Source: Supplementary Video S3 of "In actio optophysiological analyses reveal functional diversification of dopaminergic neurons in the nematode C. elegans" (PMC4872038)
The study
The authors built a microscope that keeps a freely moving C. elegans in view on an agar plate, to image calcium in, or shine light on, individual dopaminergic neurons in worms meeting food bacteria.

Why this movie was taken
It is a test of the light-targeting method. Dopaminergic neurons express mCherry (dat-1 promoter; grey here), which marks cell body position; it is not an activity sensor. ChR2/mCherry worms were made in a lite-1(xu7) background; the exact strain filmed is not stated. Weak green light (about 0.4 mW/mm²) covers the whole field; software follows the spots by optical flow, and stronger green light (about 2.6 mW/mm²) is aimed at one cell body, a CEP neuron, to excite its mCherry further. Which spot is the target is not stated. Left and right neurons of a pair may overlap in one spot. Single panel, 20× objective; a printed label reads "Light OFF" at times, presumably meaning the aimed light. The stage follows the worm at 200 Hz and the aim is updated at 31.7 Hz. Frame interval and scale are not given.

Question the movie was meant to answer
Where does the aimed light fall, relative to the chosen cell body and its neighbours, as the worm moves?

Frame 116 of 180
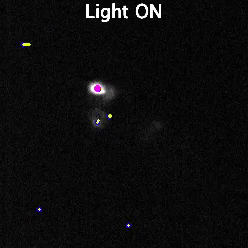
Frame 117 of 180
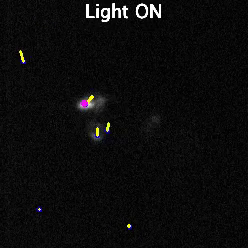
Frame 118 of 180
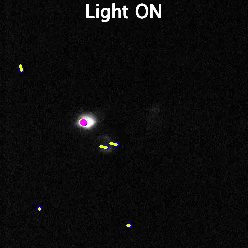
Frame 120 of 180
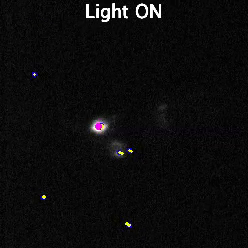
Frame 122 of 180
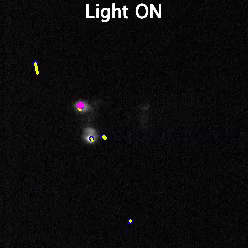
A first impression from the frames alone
Tracker trails are shorter than the soma's frame-to-frame movement, so hidden updates may explain the unexpected hit at frame 118. Seen: between consecutive frames (70-71, 116-117, 117-118, 137-138) the drawn trail covers only about a third to a half of the marker's displacement. At 117 and 138 the target's trail is long and its mCherry drops. At 118 net displacement is again about a soma width, but the visible trail is short and points another way than the net path, and the soma is near saturation. Hits at 112, 116, 125, 140, 142 and 145 also have little visible trail on the target. Inference: each movie frame probably spans more than one aim update, and delivery follows the last small step rather than the whole displacement. This would revise the notes' rule that brightness follows distance from the previous frame's marker, and it would make the swing rhythm slower than if each frame were one 31.7 Hz update. Frame 122 is an exception (dim, short trail), and the marker hides part of each trail.

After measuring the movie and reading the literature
Tracking trails show the movie skips tracker steps
In one test movie of light aimed at one neuron in a crawling worm, the drawn tracking trails show that each stored frame spans about three tracker steps, but the last step does not explain when the light hits, and in 2 of 44 lit frames the neighbouring neuron brightened as if the light had landed on it instead.

The movie asks whether light aimed at one CEP neuron lands there while the worm swings its head. The first reader noticed that the tracker trails are too short for the movement between frames, and proposed that hidden aim updates explain why frame 118 is brightly lit after a soma-width jump.

Two limits come first. There is no tracker log, so timing and cause are inferred. And frame 118 stays unexplained by every rule tested here.

The short trails are real. At the neighbouring CEP, in 52 frames with clear movement, trails cover a median 31% of it. They are not shrunken copies of the whole movement. In 68 usable frames they fit a curved path of which only the last third or so is drawn, better than a shortened straight line in every bootstrap: 3.3 steps per stored frame, or about 2.5 allowing for end-point loss. Simulated shrunken trails never produced this advantage, and it does not depend on frames 117-119, though it is weak before the light comes on. So the stored movie very probably skips tracker steps. If one step is one 31.7 Hz update, a stored frame lasts about 0.1 s and a head swing about 3 s.

The second half, that delivery follows only the last step, does not hold. Over 45 Light ON frames trail length predicts target brightness no better than whole displacement. At 118 the neighbour's trail is fifth longest of 45, and 119 has the same target trail but is dim. The target's own trail correlates with brightness even with the aimed light off, so it is a poor probe.

Two frames point to an older aim. At 122 and 131 the target is dim and the neighbouring CEP is brighter than in any of 83 frames without the aimed light. These are the only two of 44 ON frames in which that neighbour lies within 18 px of the target's previous-frame marker. The likely reading is that light still aimed at the old position lit the neighbour. Against this, 2 of 44 versus 0 of 83 is not significant (p=0.12), the lag was chosen after looking, a two-frame lag fails at 123 and 132, and no light-off frame matches the closest distances. Focus or overlap remains possible.

The paper states that no other cell was lit; none of its four figures plots aim error and the supplement gives no frame rate for this movie. That delay puts light off target in moving worms is established (PMC3970007, PMC8827482). What is left is a small methods point about one movie: subsampling well supported, last-step delivery not supported, neighbour hits suggestive.

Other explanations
Trails drawn at reduced scale: against, next-displacement term, curved-path fit, simulation null, direction at 118; for, median direction error only 8 degrees in 33 frames; 0.07.
Optical flow under-follows then jumps: for, marker up to 8 px off the bright centroid; against, trail is a fairly steady fraction of movement; 0.05 as main cause.
Brightness set by focus, blur or rotation alone: for, target-trail correlation exists with light off; against, ON sums run about 5,500-36,000 around an OFF median of about 5,400, and marker displacement predicts much less with light off (rho about -0.15 to -0.20); 0.1 alone, partial share likely.
Whole-frame stale aim for the target generally: for, centroid to previous-frame marker rho -0.62 ON, +0.07 to +0.09 OFF; against, the centroid is pulled by the light, and 118 should have missed; needs variable latency, not shown; 0.5.
Neighbour flash is focus or overlap: for, Fisher p=0.12, and the wider distance-brightness correlation is as strong OFF; against, OFF frames 96 and 165 at about 18 px are not bright (96 and 84), though no OFF frame came closer than that, so the match is imperfect; 0.35.

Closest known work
Nearest: PMC3970007 (passages opened), targeted light in freely moving worms: latency 28.6 +/- 3 ms, and minimum target spacing depends on worm speed and latency (two neurons as close as 50 um shown). Same: latency limits targeting. Differs: bench measurement, no frame-by-frame hits and misses.
PMC8827482 (passages opened): says high latency makes light arrive off-target; <=200 ms in >95% of frames, about 40 um; populations, head/tail targets.
PMC3182168 (abstract only): neuron-sized target tracking.
PMC4872038 (source, opened): claims no other cell was lit.
Left as new: only that this validation movie is subsampled about threefold, and two candidate neighbour hits in it.

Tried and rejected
First trail extractor returned all zeros (bug masking every yellow pixel); replaced in a check. Marker-soma offset as predictor: rho 0.00. Target visible trail as predictor: rejected, -0.47 with light off. Lag scan of neighbour brightness: OFF control matches it. Two-frame lag for the neighbour flash: 123 and 132 contradict it. Fisher test 2/44 v 0/83: p=0.12. S2 swing as a clock: slow worm, and the automatic period hit its search limit.

